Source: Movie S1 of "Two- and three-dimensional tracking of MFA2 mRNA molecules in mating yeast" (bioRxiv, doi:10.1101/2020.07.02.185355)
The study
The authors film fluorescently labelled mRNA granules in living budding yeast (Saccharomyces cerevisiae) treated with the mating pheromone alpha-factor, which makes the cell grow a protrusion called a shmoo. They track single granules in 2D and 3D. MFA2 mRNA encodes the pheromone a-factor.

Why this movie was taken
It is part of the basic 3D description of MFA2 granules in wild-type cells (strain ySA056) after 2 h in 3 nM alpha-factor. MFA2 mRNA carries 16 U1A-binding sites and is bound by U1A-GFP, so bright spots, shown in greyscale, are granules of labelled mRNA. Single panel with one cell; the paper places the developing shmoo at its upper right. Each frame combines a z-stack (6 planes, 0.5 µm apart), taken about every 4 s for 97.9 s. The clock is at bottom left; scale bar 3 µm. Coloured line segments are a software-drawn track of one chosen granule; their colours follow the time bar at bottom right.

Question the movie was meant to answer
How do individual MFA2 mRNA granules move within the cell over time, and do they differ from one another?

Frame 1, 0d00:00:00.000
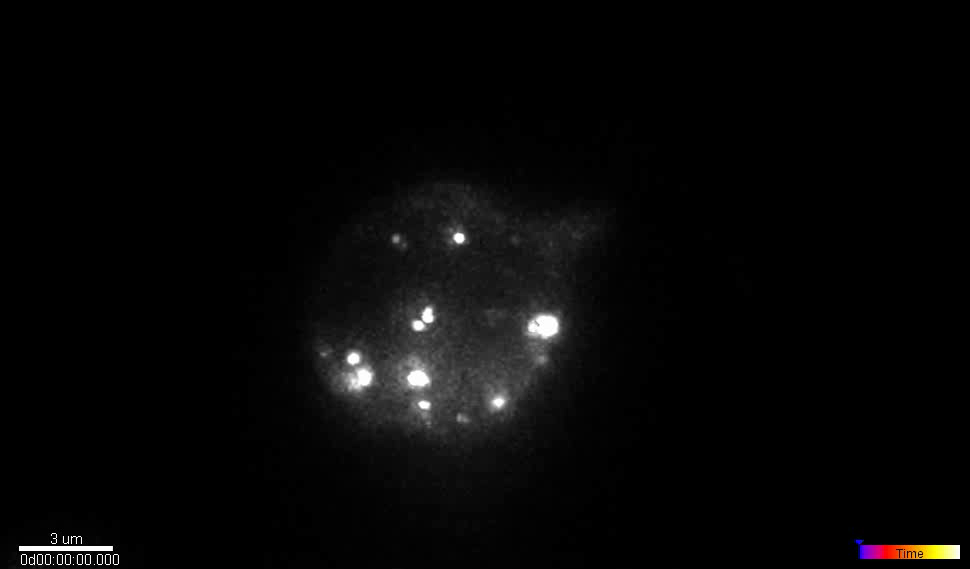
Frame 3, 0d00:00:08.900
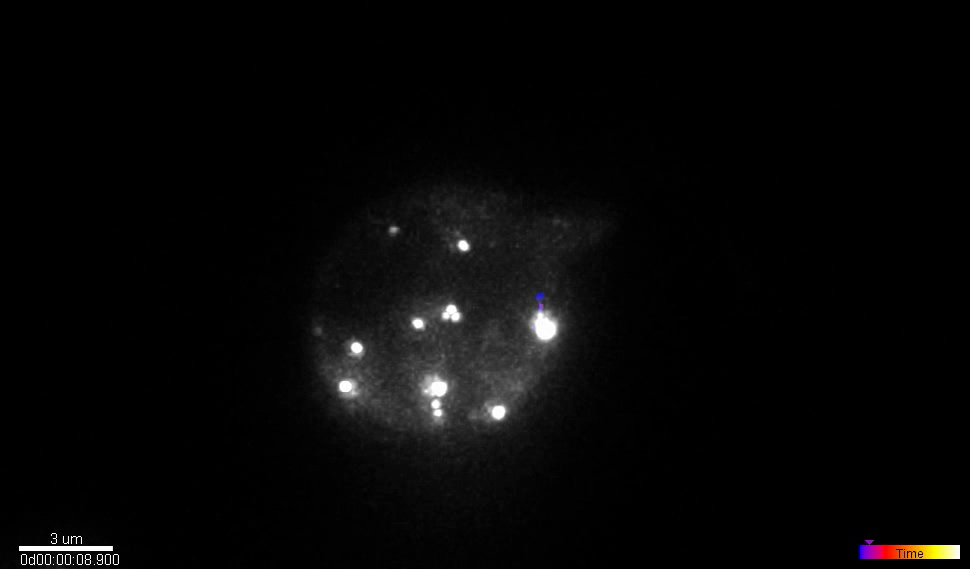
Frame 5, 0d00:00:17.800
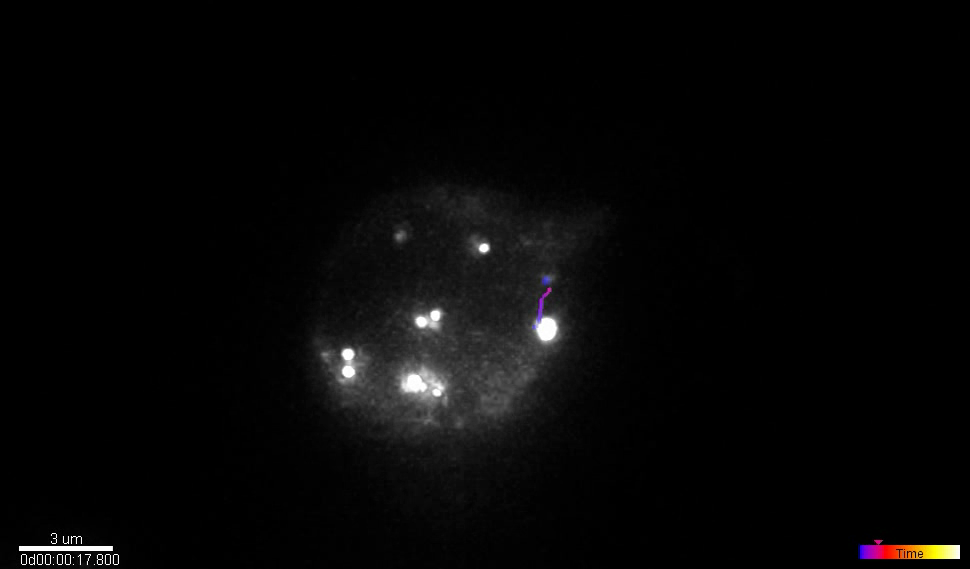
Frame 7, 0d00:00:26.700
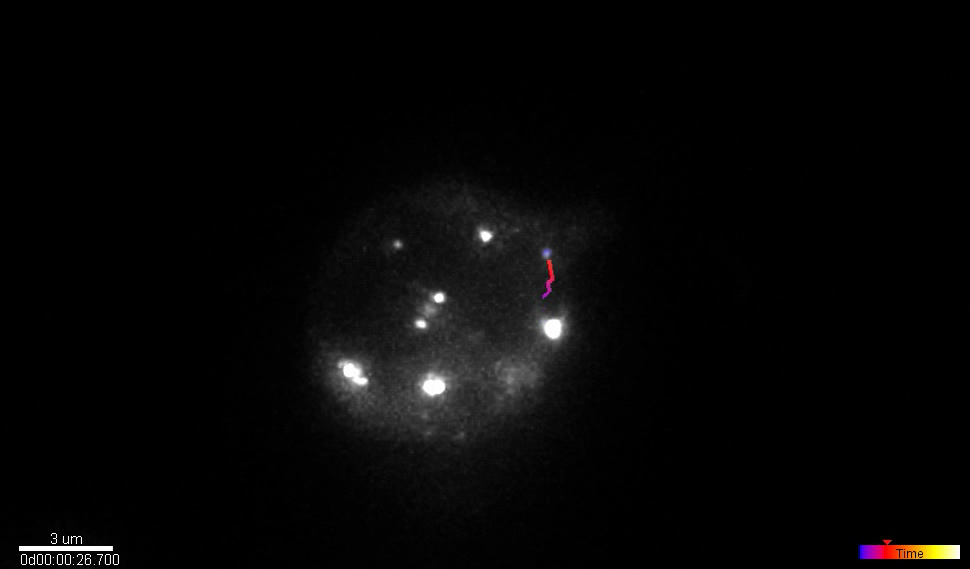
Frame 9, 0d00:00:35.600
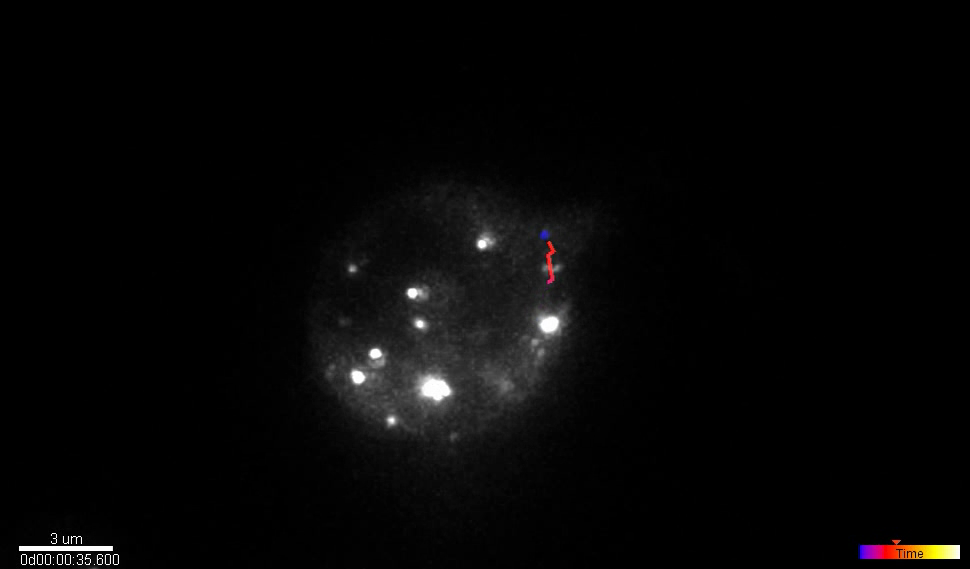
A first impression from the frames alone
Persistent granule-free zone whose edge may channel the tracked granule. Seen: granules crowd the rest of the cell body but almost never enter this region, and the early track follows its outer side toward the shmoo base. Its diffuse signal is not the lowest in the cell, since the upper far side is dimmer yet contains granules, so a simply thin or unsampled region is unlikely. Known: nuclei and vacuoles exclude large cytoplasmic bodies, and in pheromone-treated yeast the nucleus is drawn toward the shmoo. Inference: the zone is probably the nucleus or a vacuole. A narrow corridor between it and the cortex would make diffusion look directed, so the early straight run need not mean motor transport.

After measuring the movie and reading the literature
Granule-free patch is unproven; narrow-corridor idea fails
In the one cell filmed, a patch about 2.5 µm wide near the mating projection stays almost free of bright mRNA spots, but random placement of the same tracks gives gaps of that size, and simple simulations of a narrow corridor beside it do not account for the one straight run drawn there.

What cannot be tested here comes first. The cell has no nuclear or vacuolar marker, no z positions and no drug treatment, so the cause of the gap is untested. Everything below rests on one cell, 12 distinct images (the 23 frames repeat in pairs) and one drawn run.

The gap is in the pixels. Pooling bright spots, the largest empty circle falls between cell centre and shmoo base, 2.5 µm across at SNR >1.5. It lies in that zone at 4 of 5 thresholds. Injected spots of moderate brightness were recovered there 118 of 120 times; very faint ones were missed, so only bright granules are known to be absent.

The gap is not shown to be special. Tracks placed at random in the same outline give gaps as large with p=0.23-0.35, or 0.63-0.98 when clusters move together, at 5 of 5 thresholds. This does not exclude an organelle, since a true 2.6 µm void falls inside the random range. Two measurements favour a real void: the circle holds 2-3 of 218 spots where about 15 are expected by area, though the place was chosen afterwards, and a dim trough coincides with it. The trough is shallow: 0.84 of its surroundings, against 0.20 in a clear void in one S4 cell. A vacuole is therefore less likely than a nucleus, which U1A-GFP may enter (inference). The only other shmooing cell measured had no large void.

The corridor argument fails for this run. The strip between trough and cell edge is about 1.85 µm wide, beside granules of 0.2-0.5 µm. Simulated diffusion gives the drawn straightness with probability 0.0012 in such a strip and 0.0016 without walls. A 0.3 µm channel raises it to 0.014, which helps the idea but remains improbable and does not fit the measured width. The test is 2D, on a selected run, with diffusion fitted to the same path.

Nor is motor transport shown. Of 10 displayed markers, 4 lack a clear spot. In frame 9 the visible spot lies 1.1 µm behind the marker, and in frame 11 further back. The granule may have reversed; missing images prevent certainty.

Fig. 1 shows this cell and track without comment on the gap. Fig. 9 models a nucleus ringed by granules. The nearest opened paper, PMC7650813, is the published version and likewise returned no exclusion-zone analysis.

Verdict: observation partly confirmed, corridor interpretation not supported, low interest. Useful by-products: the duplicate frames and a doubtful track link at frame 9.

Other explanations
1. Nucleus (25%). For: mildly dim; U1A-GFP is small enough to enter the nucleus (inference), so it need not be dark; the paper suggests still granules sit on perinuclear ER, and a still granule lies at (420,322). Against: no marker; gap within chance.
2. Vacuole (15%). For: the S4 void looks like a vacuole or nucleus. Against: a vacuole should exclude GFP strongly, and the ratio here is 0.84 against 0.20. Out-of-focus light could fill it, and S1 and S4 may differ in optical sectioning. The darker upper left is at least as good a candidate.
3. Motor-driven run (not tested). For: the drawn path is straighter than diffusion. Against: one selected run, diffusion coefficient from the same path, last step without a matching spot.
4. Tracking error at frames 7-9 (about 50%). For: 4 of 10 markers are unlit, and the visible spots step back in frames 9 and 11. Against: alternate images are missing, two granules could be present, and the marker partly hides what is under it.
Rivals 3 and 4 concern the run, not the gap.

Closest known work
PMC7650813 (opened, keyword passages), the published version of the source: same granules and tracking; calls bright still granules perinuclear; no exclusion zone or corridor model in the passages returned. PMC4053424 (opened, keyword passages): P-bodies tracked in budding yeast with diffusion coefficients in wild type, myo4 and she2 mutants; same kind of motion test, in buds, with no organelle-corridor analysis in the passages returned. PMC4811765 (not opened, search result only): mRNP diffusion falls on glucose starvation. That nuclei and vacuoles exclude large cytoplasmic bodies is established knowledge. Left as new: only the untested idea of a shmoo-side corridor, which the simulation does not support for this run.

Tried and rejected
A first null-model script gave no output and was rewritten. An intensity threshold of 9 for the cell mask cut off the dim upper left; the chance test uses 5. Spot thresholds of SNR 0.4-0.6 were rejected because inverted dips outnumber peaks in the zone. The automatic marker position for frame 5 caught a line segment and was read by eye as (545,280). The empty-circle test separated the S4 ring cell (2.08 µm) from two other S4 cells (0.71-0.75 µm); the S4 scale is approximate. Not run: power of the chance test; diffusion with an independent D or in 3D; Movie S6.

